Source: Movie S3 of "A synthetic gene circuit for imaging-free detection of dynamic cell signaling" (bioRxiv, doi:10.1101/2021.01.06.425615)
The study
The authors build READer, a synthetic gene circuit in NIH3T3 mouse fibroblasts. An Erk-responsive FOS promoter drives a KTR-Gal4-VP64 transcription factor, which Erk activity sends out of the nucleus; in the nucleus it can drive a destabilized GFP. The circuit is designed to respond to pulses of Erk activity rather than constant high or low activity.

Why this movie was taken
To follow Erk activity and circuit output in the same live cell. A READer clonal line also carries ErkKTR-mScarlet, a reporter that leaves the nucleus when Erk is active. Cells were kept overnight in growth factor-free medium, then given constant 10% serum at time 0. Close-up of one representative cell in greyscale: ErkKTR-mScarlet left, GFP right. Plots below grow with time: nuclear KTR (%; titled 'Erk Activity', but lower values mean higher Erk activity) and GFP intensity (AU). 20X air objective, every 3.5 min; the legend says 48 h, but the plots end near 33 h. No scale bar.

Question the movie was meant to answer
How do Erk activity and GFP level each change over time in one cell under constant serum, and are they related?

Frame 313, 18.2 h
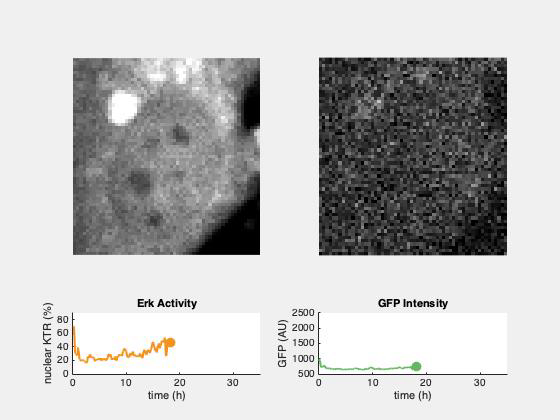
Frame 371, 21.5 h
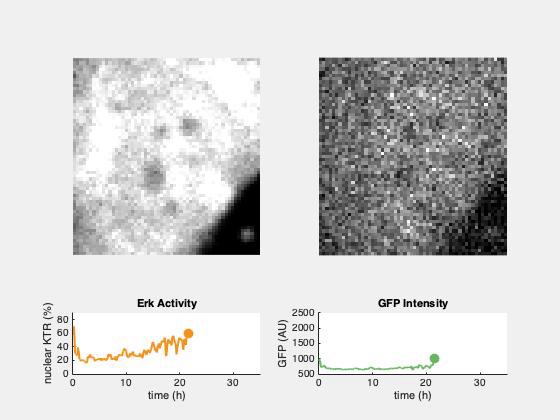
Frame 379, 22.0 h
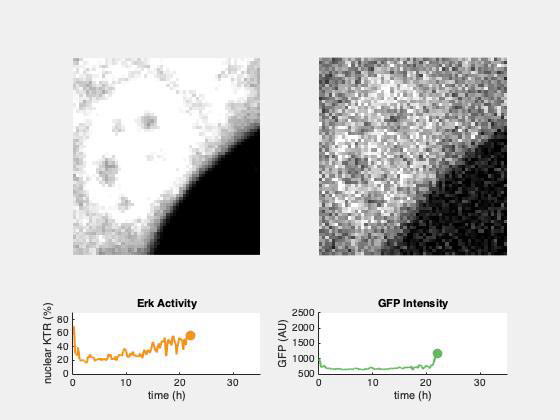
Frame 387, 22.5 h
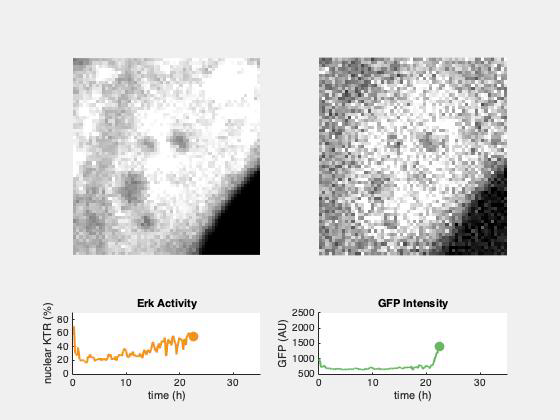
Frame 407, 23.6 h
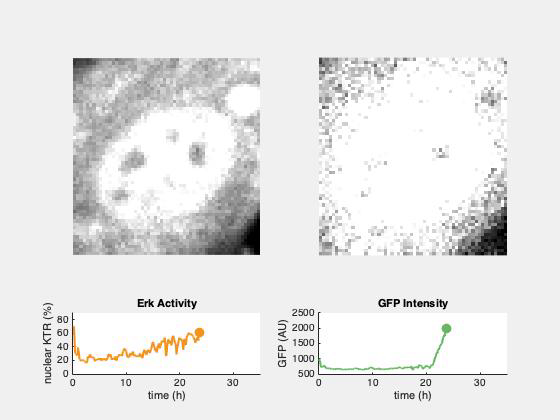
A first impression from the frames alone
Late Erk pulses may form a roughly 1.9 h rhythm that persists while mean Erk activity falls and then recovers. The lowest nuclear KTR points I read during the movie fall near 15.4, 17.5, 19.4, 21.1, 22.9, 24.7, 26.6, 28.6 and 30.3 h. The gaps are 1.7-2.1 h, averaging about 1.9 h. Several of these points are backed by a sharply dark nucleus (17.5, 19.4, 24.7, 26.6, 28.6 h). Amplitude changes a lot and the baseline drifts both ways, yet the spacing barely changes. The notes treated these pulses as irregular. Caveats: I left out the smaller events at 20.6 and 23.4 h, and 30.3 h is the start of a shallow plateau rather than a clean pulse, so choosing events may exaggerate the regularity. Ultradian rhythms of about 2 h are known for other genes, such as Hes1, in serum-stimulated fibroblasts. A delayed transcriptional feedback (for example DUSP or Sprouty) or coupling to such a rhythm is my guess. If real, READer might receive a periodic input rather than random pulses.

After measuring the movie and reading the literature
Two-hour Erk rhythm in one cell unproven
In one fibroblast kept in serum, pulses of Erk activity seem to come every two hours; counting every pulse makes the timing uneven, a weak two-hour component remains in this one cell, and none of 27 other cells tracked in serum showed it.

The test that matters most could not be run: blind autocorrelation of sibling cells given the same starve-and-serum step. Their traces exist only as small plots. Everything about a rhythm here rests on one cell.

When a starved NIH3T3 fibroblast gets serum, Erk switches on and the KTR leaves the nucleus. After about 14 h this cell's KTR drifts back in, broken by brief exits that are Erk pulses. The pulses are real: the plotted trace, recovered from all 575 frames, matches a ratio measured from the image itself (r = 0.95), and the nucleus is plainly dark at the main dips.

The reported evenness is overstated. The 20.65 h dip, set aside as smaller, is deeper than the 21.1 h dip that was kept; 26.6 h is mostly a step down and 30.3 h is no trough. Counted blindly, intervals have a CV of 0.37-0.65 rather than 0.08, no more even than AR(1) noise.

A weaker two-hour component does remain, and it counts against calling the pulses purely random. The trace correlates with itself at 1.92 h (0.35) and 3.73 h (0.30), in both halves and in the raw pixels, but not in the early constant-on period. AR(1) noise rarely does this (p <= 0.003), and random-pulse models do so in 2-4% of runs. Chains of dips about 1.9 h apart are rare in null traces (p <= 0.010), but mostly not once any spacing is allowed (p 0.04-0.52). None of these figures allows for choosing this cell and this pattern.

Other cells do not share it. In Movie S2, 0 of 27 growth-medium tracks have a two-hour peak of 0.2 in any 8 h window, while an added rhythm was recovered in 25 of 27; 6 of 22 GF-free tracks reach 0.2 but none 0.3. That line had no serum step, so it is not an exact control. The six other READer cells in Figure S16 look uneven by eye.

The paper plots this trace (Figure 3C, S16 cell 1) and simulates late pulsing as stochastic; I found no interval analysis. Irregular ERK pulsing is described for several immortalised lines (PMC8918804).

Seen: real pulses, uneven when all are counted, with a weak 1.9 h component in one cell. Inferred: that the component is chance. Untested: any oscillator, and any link to DUSP, Sprouty or Hes1.

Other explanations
1) A noisy oscillator of about 1.9 h in this cell after 14 h; about 22%. For: the autocorrelation and chain results above. Against: off-phase dips, uncorrected selection, 0 of 27 growth-medium tracks. DUSP, Sprouty or Hes1 coupling is untested.

2) Technical artefact as main cause (manual ellipse, focus, shape change); about 6%. For: measurements were made by hand in ImageJ, no non-phosphorylatable KTR, display saturates at about 21.5-24 h. Against: an independent pixel ratio reproduces the dips, and the nucleus darkens while the ring stays roughly steady.

3) Repeated or spliced frames: rejected, no near-identical consecutive frames.

4) A rhythm made by detrending: unlikely, null models went through the same filter.

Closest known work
Nearest: PMC8918804 (opened), ERK in mouse ES cells. Same: KTR pulse trains tested against random-pulse models. Differs: interpulse mode about 7.7 min, many cells. It says several immortalised lines and keratinocytes show more irregular stochastic pulsing, as here. What would be left as new is a 1.9 h ERK period in fibroblasts, which is unproven.
- PMC6220176 (opened): stochastic ERK pulses driven by protrusions; no 2 h rhythm in the passages read.
- PMC5206726 (opened): model with ERK oscillations of 1 h or longer; theory only in the passages read.
- PMC4197574 (opened): review; Hes1 2-3 h in fibroblasts, ERK 12-15 min in epithelium.
- PMC4670727, PMC7395546: listed in searches, not opened.

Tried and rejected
A first marker tracker failed (x error up to 88 px) and was replaced. The chain test against uniform random events was redone with AR(1) and pulse nulls: still rare at the reader's fixed spacing, mostly not significant when any spacing is allowed. The T+2T score was post hoc. Any-lag peaks in Movie S2: 1 of 49 tracks reached 0.30 (0.40 at 3.25 h), so a peak as strong as this cell's (0.33 on the same score) is uncommon there. Figure S16 cells could be judged only by eye; figure files are not in the sandbox.

